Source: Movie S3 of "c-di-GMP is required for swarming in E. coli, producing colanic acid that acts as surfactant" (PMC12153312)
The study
The authors ask how the second messenger c-di-GMP, the enzymes that make it, and secreted polysaccharides affect swarming, the collective flagella-driven movement of E. coli over soft agar. They compare wild type and mutants on swarm plates (0.5% agar), which normally contain 0.5% glucose.

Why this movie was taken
It shows wild-type E. coli (MG1655) on swarm agar with no glucose added; a companion movie shows the same strain with the standard 0.5% glucose. Single-panel phase contrast view, no fluorescent marker; the rod-shaped bacteria look dark. The edge of the bacterial growth was viewed under a cover glass with a 40x objective after about 4 h at 30 °C. The methods give 10 frames per second for up to 30 s, and the movies are described as real time; no clock is printed. The printed scale bar reads 100 pixel; the methods give a field of about 120 × 120 µm for 1,004 × 997 pixels, but this file has different dimensions, so its exact scale is unsure.

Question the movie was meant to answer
How do the cells at the edge behave when no glucose is added to the plate?

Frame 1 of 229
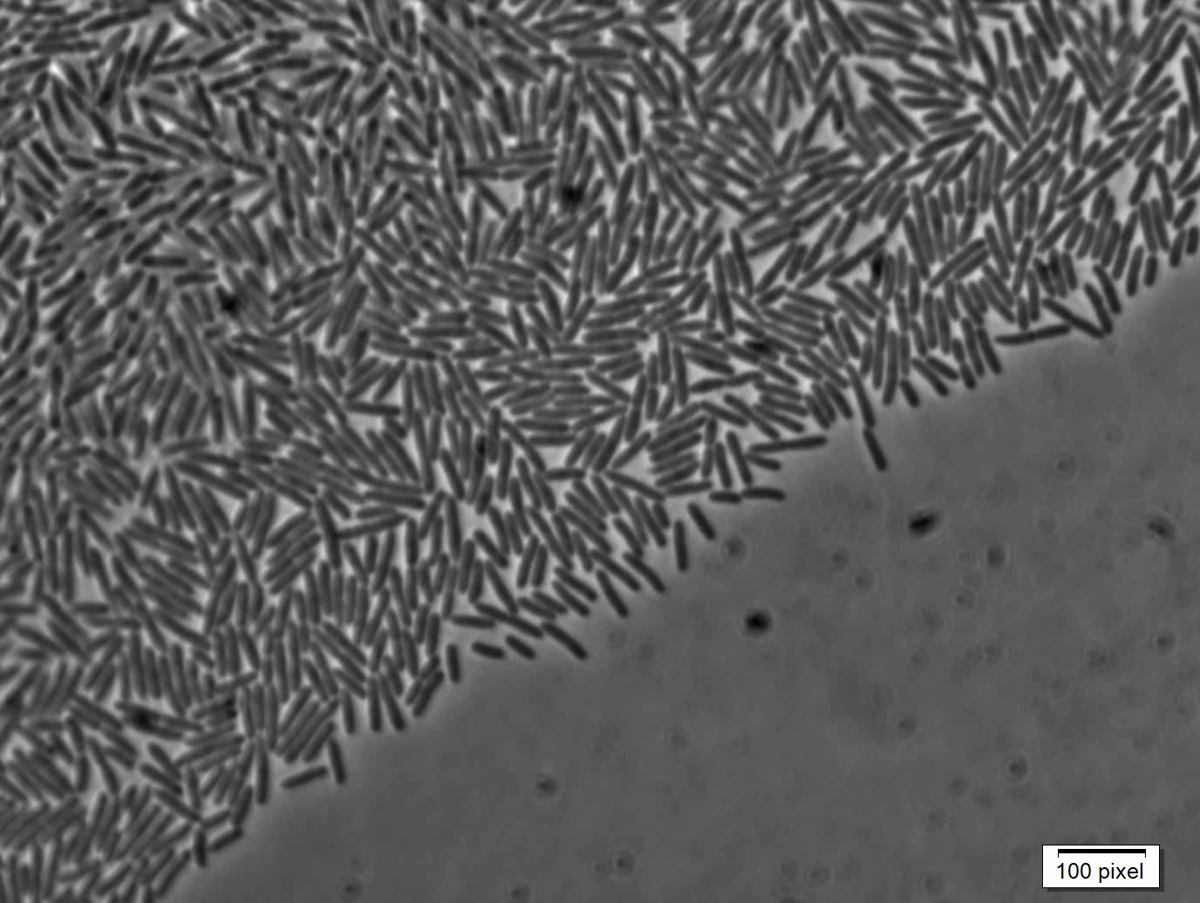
This is the rim of a wild-type *E. coli* colony, where cells meet bare agar they have not yet colonised. Each rod carries several flagella, too thin to resolve here, whose motors run on the proton motive force. On soft agar, swarming needs working flagella and also a thin film of fluid, drawn from the agar partly by osmotically active material the cells release, including polysaccharides. In many bacteria, high c-di-GMP favours surface attachment and restrains flagella; in *E. coli* it does so partly through YcgR, which brakes the motor. Glucose could matter as fuel, as a source of secreted polysaccharide or other osmolytes, or through signalling, and here it has been left out.

The population is already crowded at its margin. Rods lie flat in what looks mostly like a single layer, packing side by side into small rafts whose orientations change over a few cell lengths, as contact between stiff rods produces. Most cells are short, and some end-to-end pairs are probably recent divisions. The front is fairly compact, with only a few cells protruding and no extended fingers. Small gaps remain among the rods, so crowding alone need not lock them in place. One frame cannot separate swimming from stalled cells; the test is whether the rafts rearrange within seconds.

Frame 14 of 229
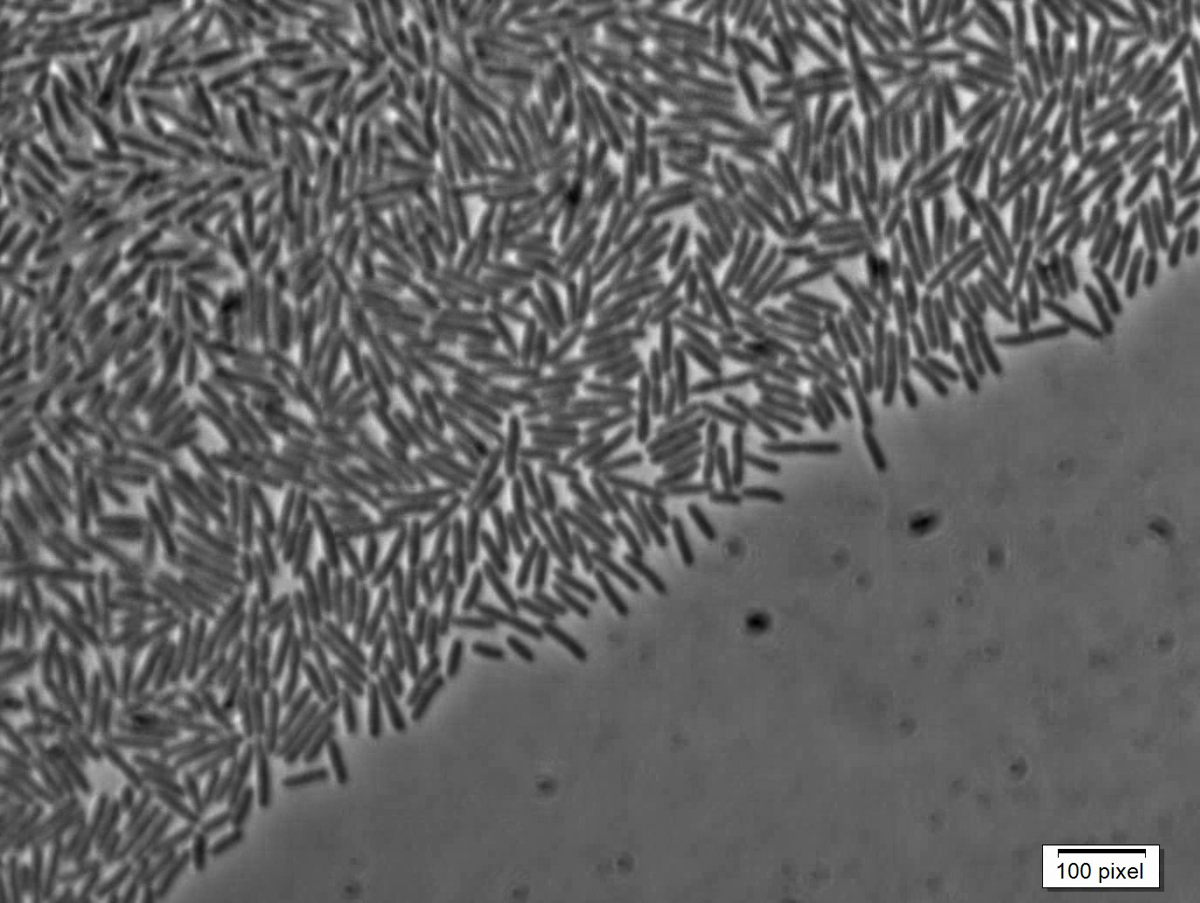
The cells behind the rim are motile, so this wild-type population can drive its flagella without added glucose. In about 1.3 s (if the movie plays at 10 frames per second), interior rafts turn, slide apart and re-form with new neighbours, while the gaps between them open and close. That is far too fast for growth, and the uneven reshuffling argues against one uniform drift, although swimming cells must also push passive neighbours along.

A margin about two to three cell lengths deep behaves differently. Nearly every cell there keeps its place and angle, apart from one rod lying along the edge that slips outward by a fraction of its length, and the front does not visibly advance. In other *E. coli* swarms, edge cells also stall, and surface tension at the outer edge is thought to restrict spreading (PMC7326100). Wetting may therefore limit the front here more than motor power does, but surface adhesion or braked motors in these cells remain possible. A patch deep in the colony also barely moves, so motility is uneven.

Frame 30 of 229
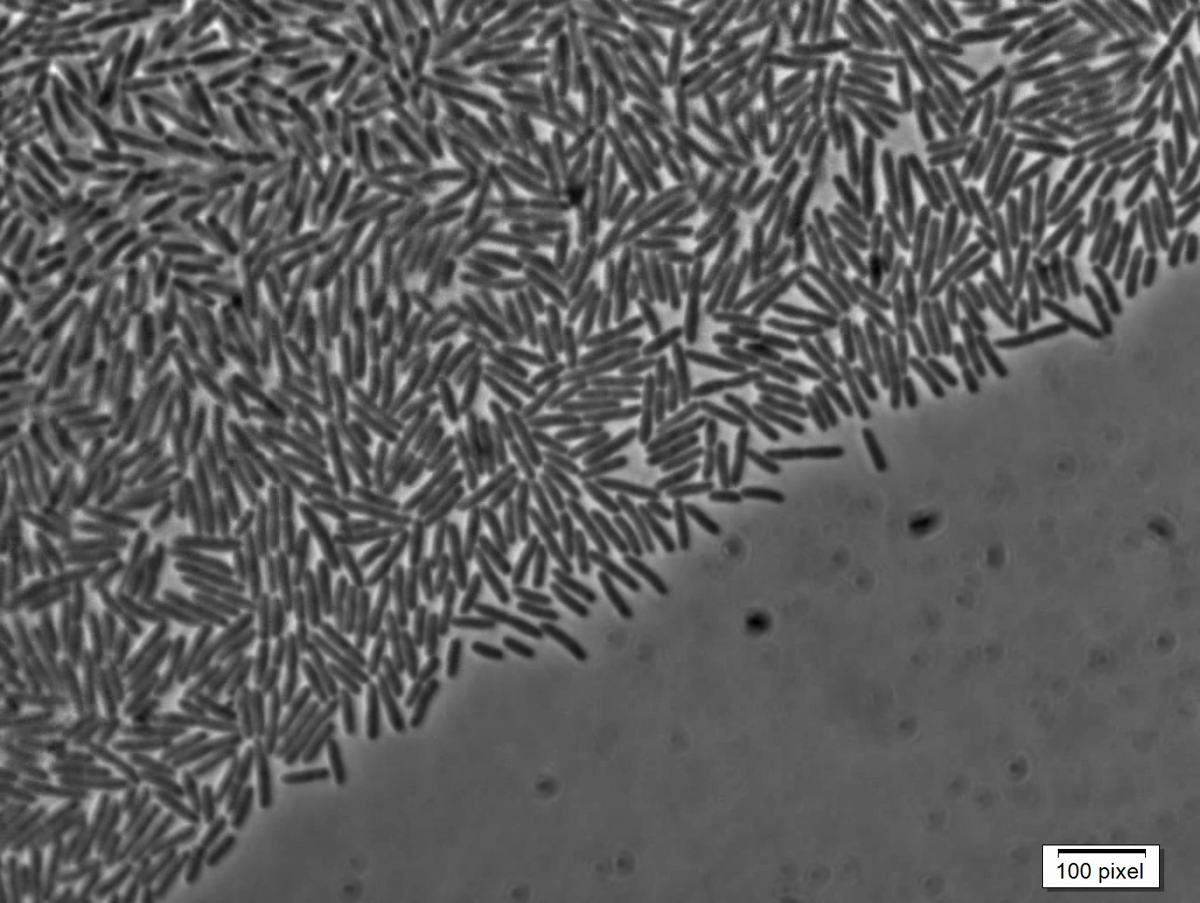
The interior cells keep swarming while the front stays put, so over these 1.6 s flagellar work goes into mixing the population rather than expanding it. Toward the upper part of the colony, groups of rods move fast enough to blur. They open a clearing a few cells wide, and within fractions of a second others enter it while new clearings appear nearby. Cells shifting together like this probably couple through collisions and the fluid that their flagella drive.

The quiet margin keeps its depth: a raft of parallel rods several cells behind the edge keeps its arrangement while cells behind it are replaced. One protruding rod stays in place after the cell touching its rear withdraws, so that neighbour was not what held it. Surface tension in a thin film, or adhesion, fits better, though a stopped motor remains possible. The still patch deep in the colony also persists.

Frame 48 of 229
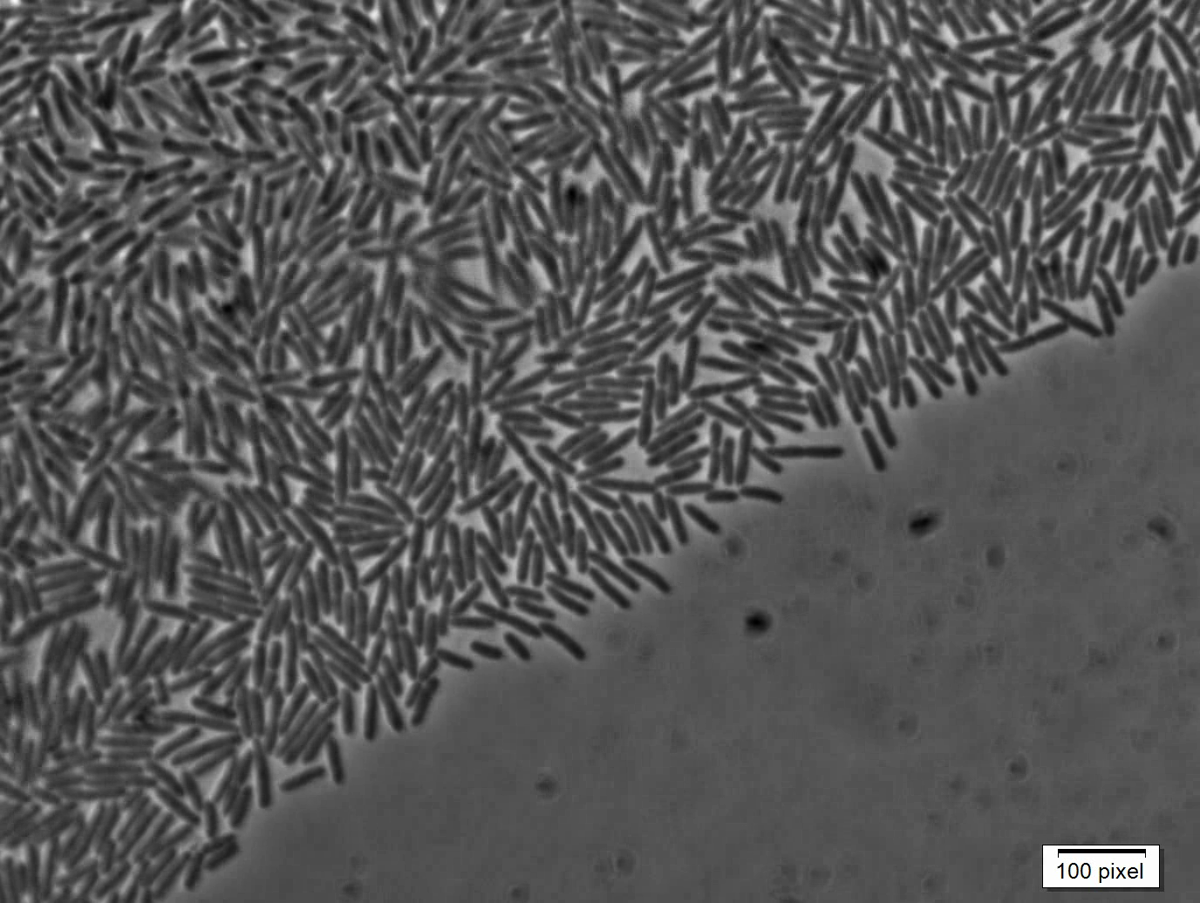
Cells from the mobile interior can now be seen reaching the front, but they stop there instead of pushing it outward. During these 1.8 s, a rod moves out of the crowd and settles alongside the protruding cell, which keeps its place and angle. The newcomer advances no further than its neighbour, as expected if both meet the same barrier, probably the thinning edge of the fluid film.

Rim cells are not all rigidly fixed. One rod that stood nearly perpendicular to the edge swings over late in the interval and ends roughly in line with the short rods beside it, while another, farther along the rim, tilts slightly. Pivoting without moving outward argues against firm adhesion along the whole of these cells, although attachment at one pole is possible. Whether their own flagella or pushes from neighbours turned them is unclear.

Behind the margin, collective mixing continues, with a blurred fan of rods sweeping around a new clearing, while the deep quiet patch still persists.

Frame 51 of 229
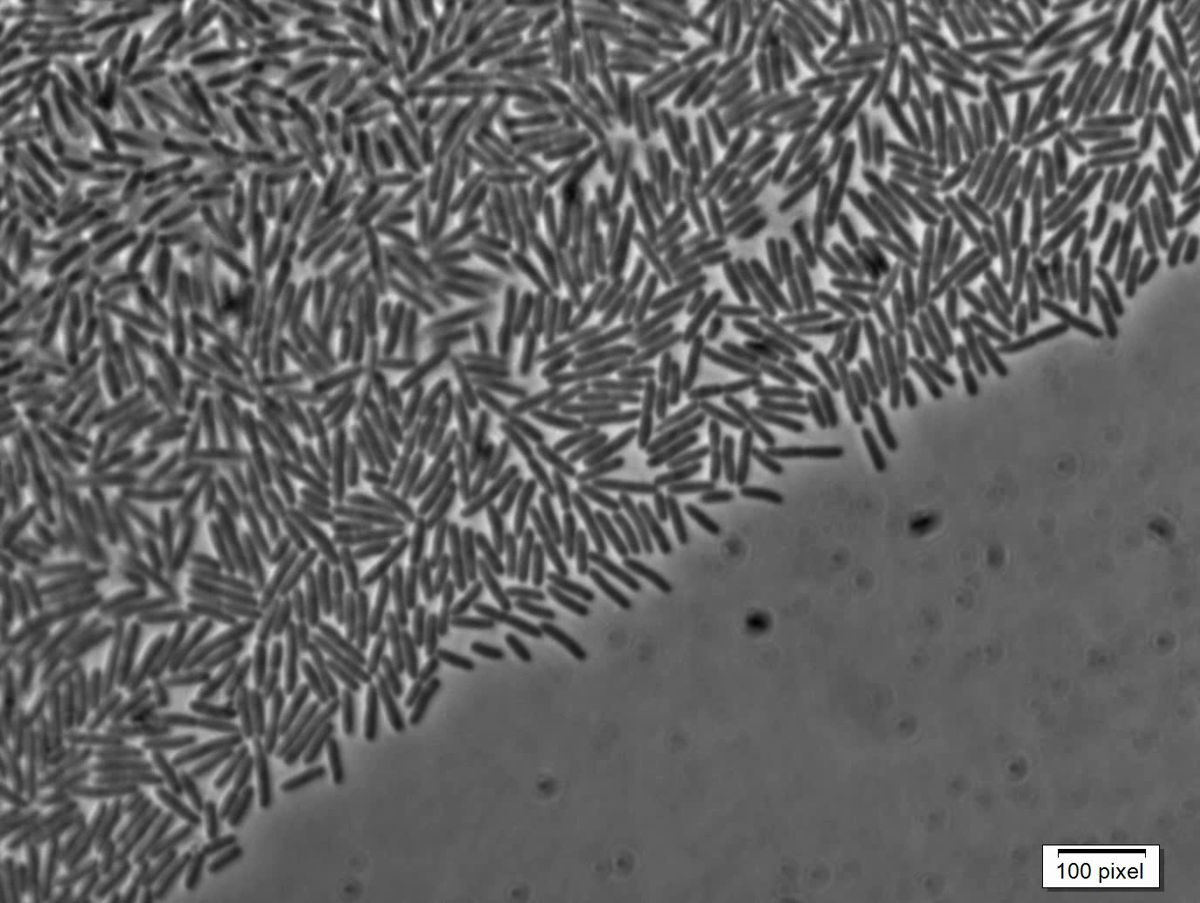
Even within about 0.3 s, interior cells move together and repack, so the motile zone works as a crowded active fluid whose flow is largely taken up before the rim. The fan of rods around the earlier clearing swings into it within about a tenth of a second. A new clearing then opens on its rimward side and is partly refilled by other rods, some still blurred. Shifts of a good part of a cell length between successive frames fit flagellar propulsion, and the short-lived clearings probably form where neighbouring groups diverge.

Closer to the edge, a raft of rods lying side by side largely keeps its order while cells next to it turn over. Tight side-by-side packing may help it resist these pushes, though thinner fluid there could slow it too. The outermost cells, including the protruding pair, do not visibly move. The interior's bursts therefore do not displace the front on this timescale, consistent with a barrier at the film's edge.

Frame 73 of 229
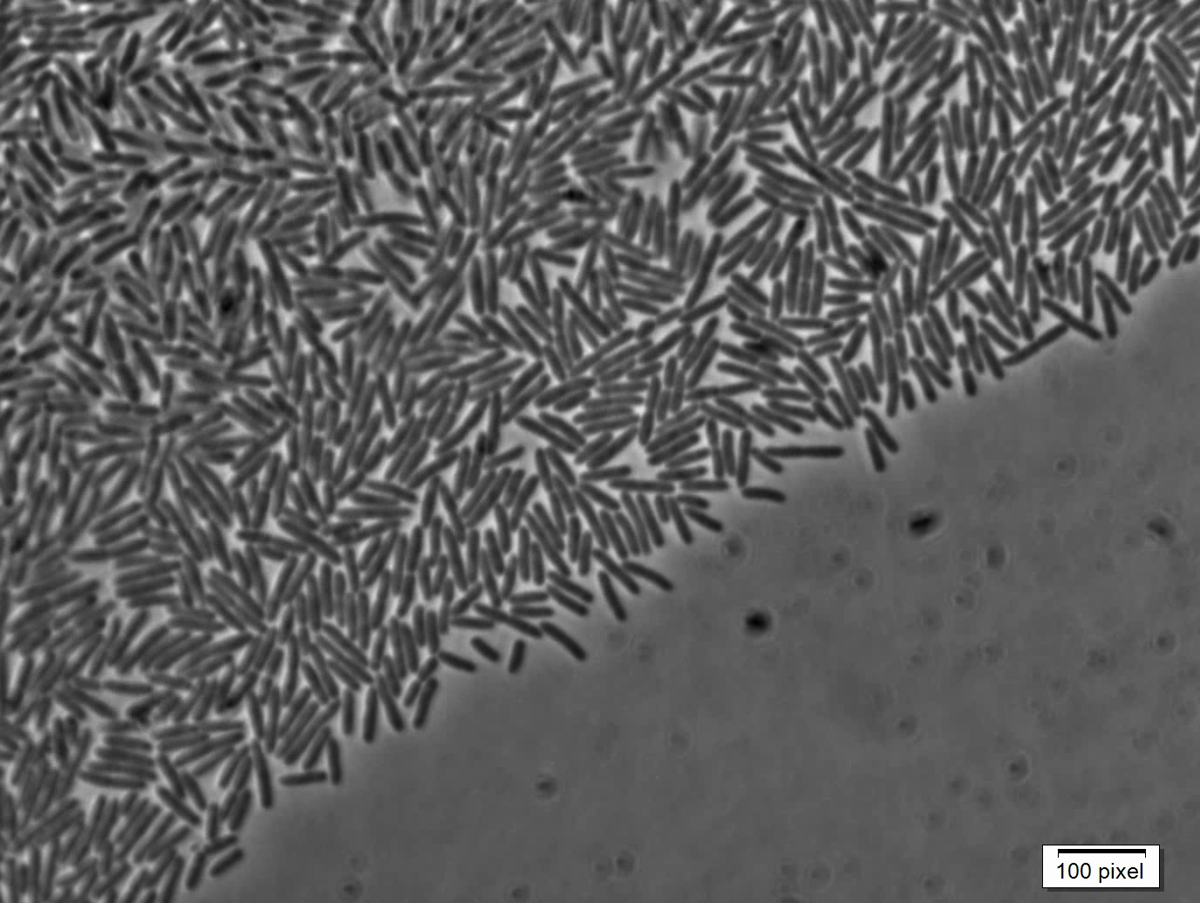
The rim cells are confined but not frozen, while the interior keeps swarming without moving the front. Early in this roughly 2.2 s interval, a short rim rod, in the same row as the one that earlier swung into line, turns out of that row by about 40° within about 0.4 s. It then turns another 20° or so more slowly before holding its angle, and its middle shifts outward by about a quarter of its length. Its neighbour in the row tilts too, and the protruding pair splays into a V. Turning while shifting argues further against adhesion along the whole cell body and suits rods trapped in a thin film that still gives a little. A sustained spin, as expected of a cell tethered by one running flagellum, is not seen, but attachment at one pole remains possible.

Behind them, clearings fill and reopen elsewhere. Swarming cells rework the rear of the side-by-side raft, while its rimward rows largely persist, so mobility falls off toward the edge. The deep quiet patch also endures.

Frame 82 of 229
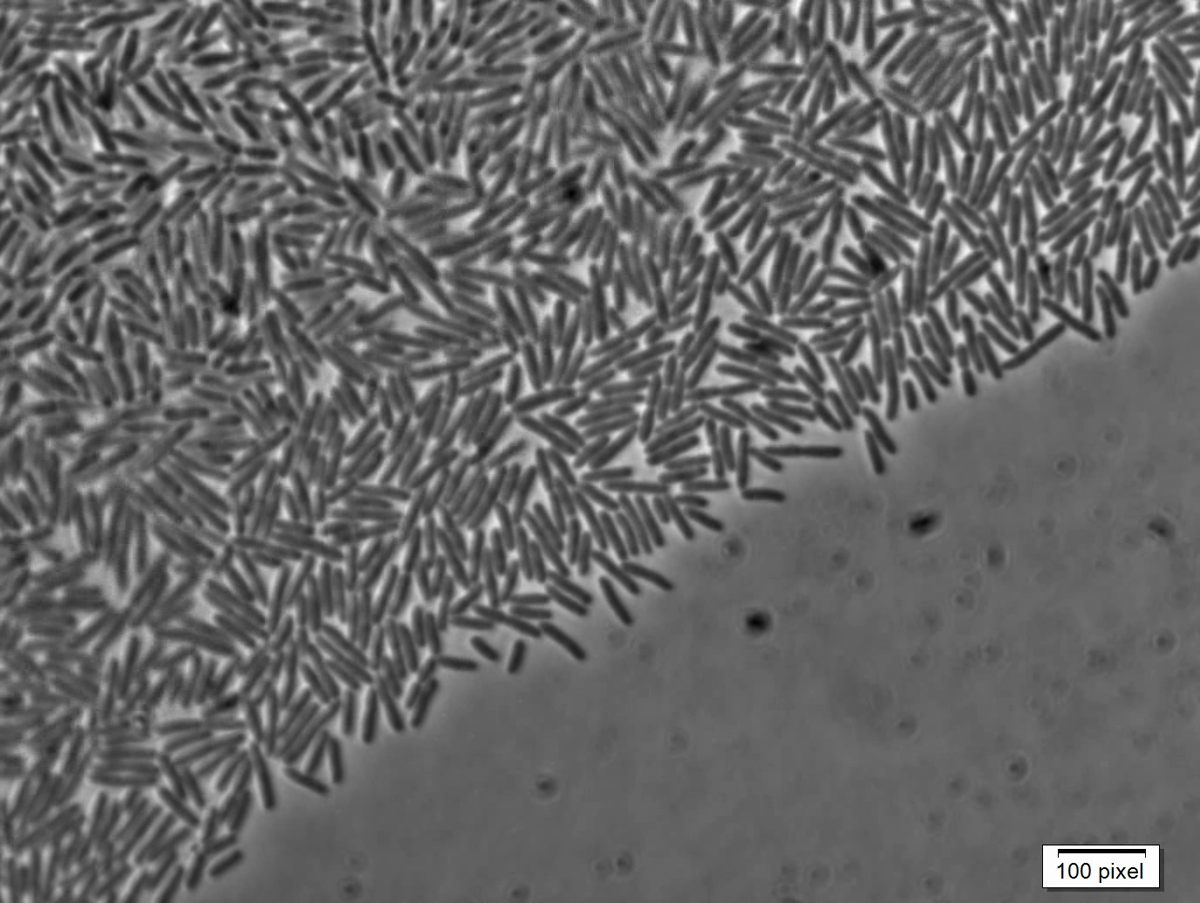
The interior swarm keeps reorganising on sub-second timescales, and the flow is locally rotational rather than directed at the front. Within about 0.4 s a stream of blurred rods curves around a clearing in the upper interior. Soon afterwards a side-by-side raft forms on its rimward flank, then breaks up as other cells fill in. Stiff rods that align on contact while pushing on shared fluid would give such short-lived swirls, as in other dense swarms. Another burst sweeps the left flank, so this activity arises at several sites.

Nearer the rim, a lone rod appears in a gap between two rafts and is gone 0.2 s later while those rafts barely change. Some fluid and free swimming space thus reach this zone, and packing probably helps slow its cells.

Farther down the rim, a rod lying nearly flat pivots within about 0.2 s, then holds its angle. The V-shaped pair, the front line and the deep quiet patch persist.

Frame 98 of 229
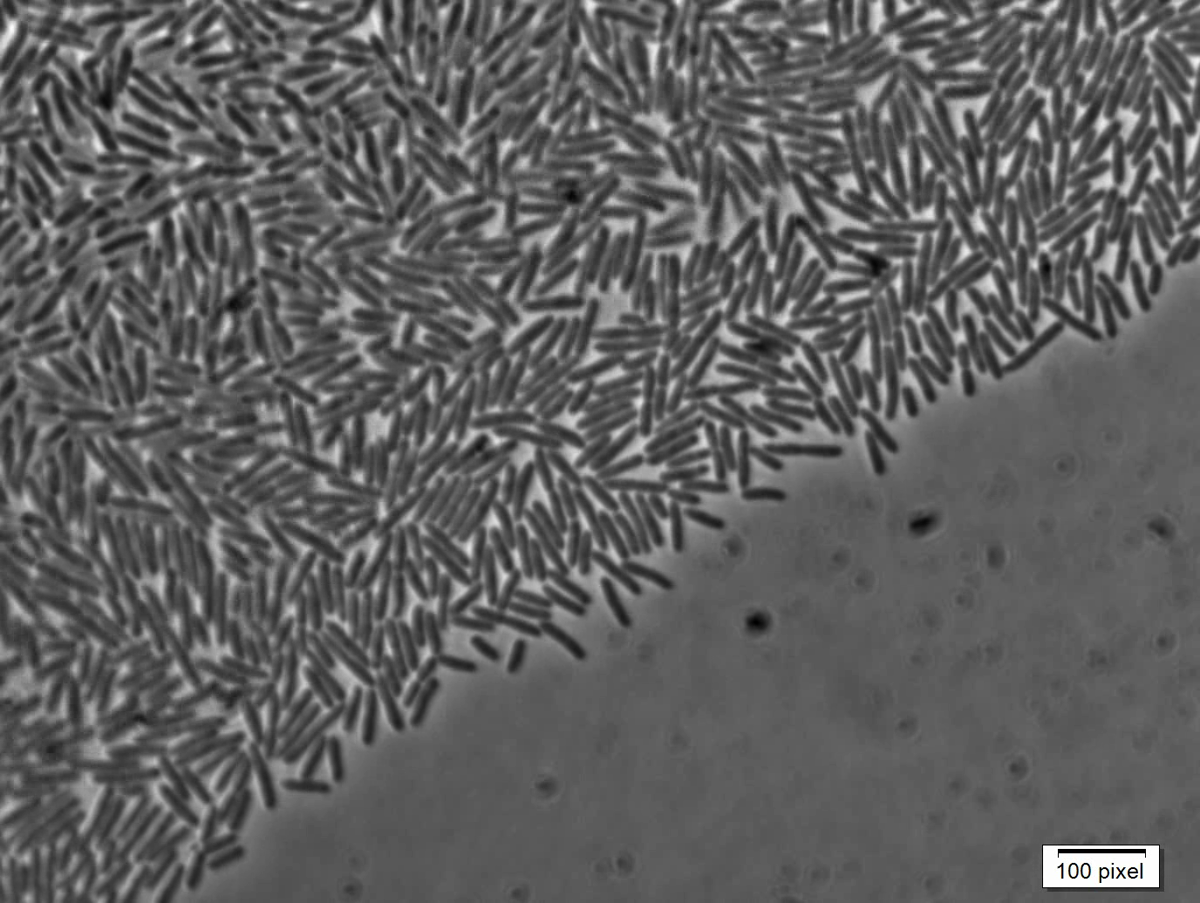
The interior cells keep driving short bursts of collective flow that cancel out locally instead of moving the front. About 1.1 s into this interval, two clearings open side by side in the upper interior. Within roughly half a second rods have largely refilled them, some still blurred by their speed. Such fast filling suggests a continuous fluid layer and swimming cells nearby, so the clearings are probably not dry patches.

Closer to the rim, cells can enter the slow zone and lodge there: a rod settles across the end of a raft early on and then barely moves for about a second. This suggests that the quiet margin traps mobile cells, by packing or thinner fluid, rather than consisting only of cells with stopped motors.

At the edge, the rod that pivoted last time swings back to lie nearly flat, and another rim rod turns to point outward. Both stay within the same boundary, which again suits confinement better than whole-body adhesion. The V-shaped pair is unchanged. The deep quiet patch keeps its core, but rods around the core change places, so that patch is slow rather than frozen.

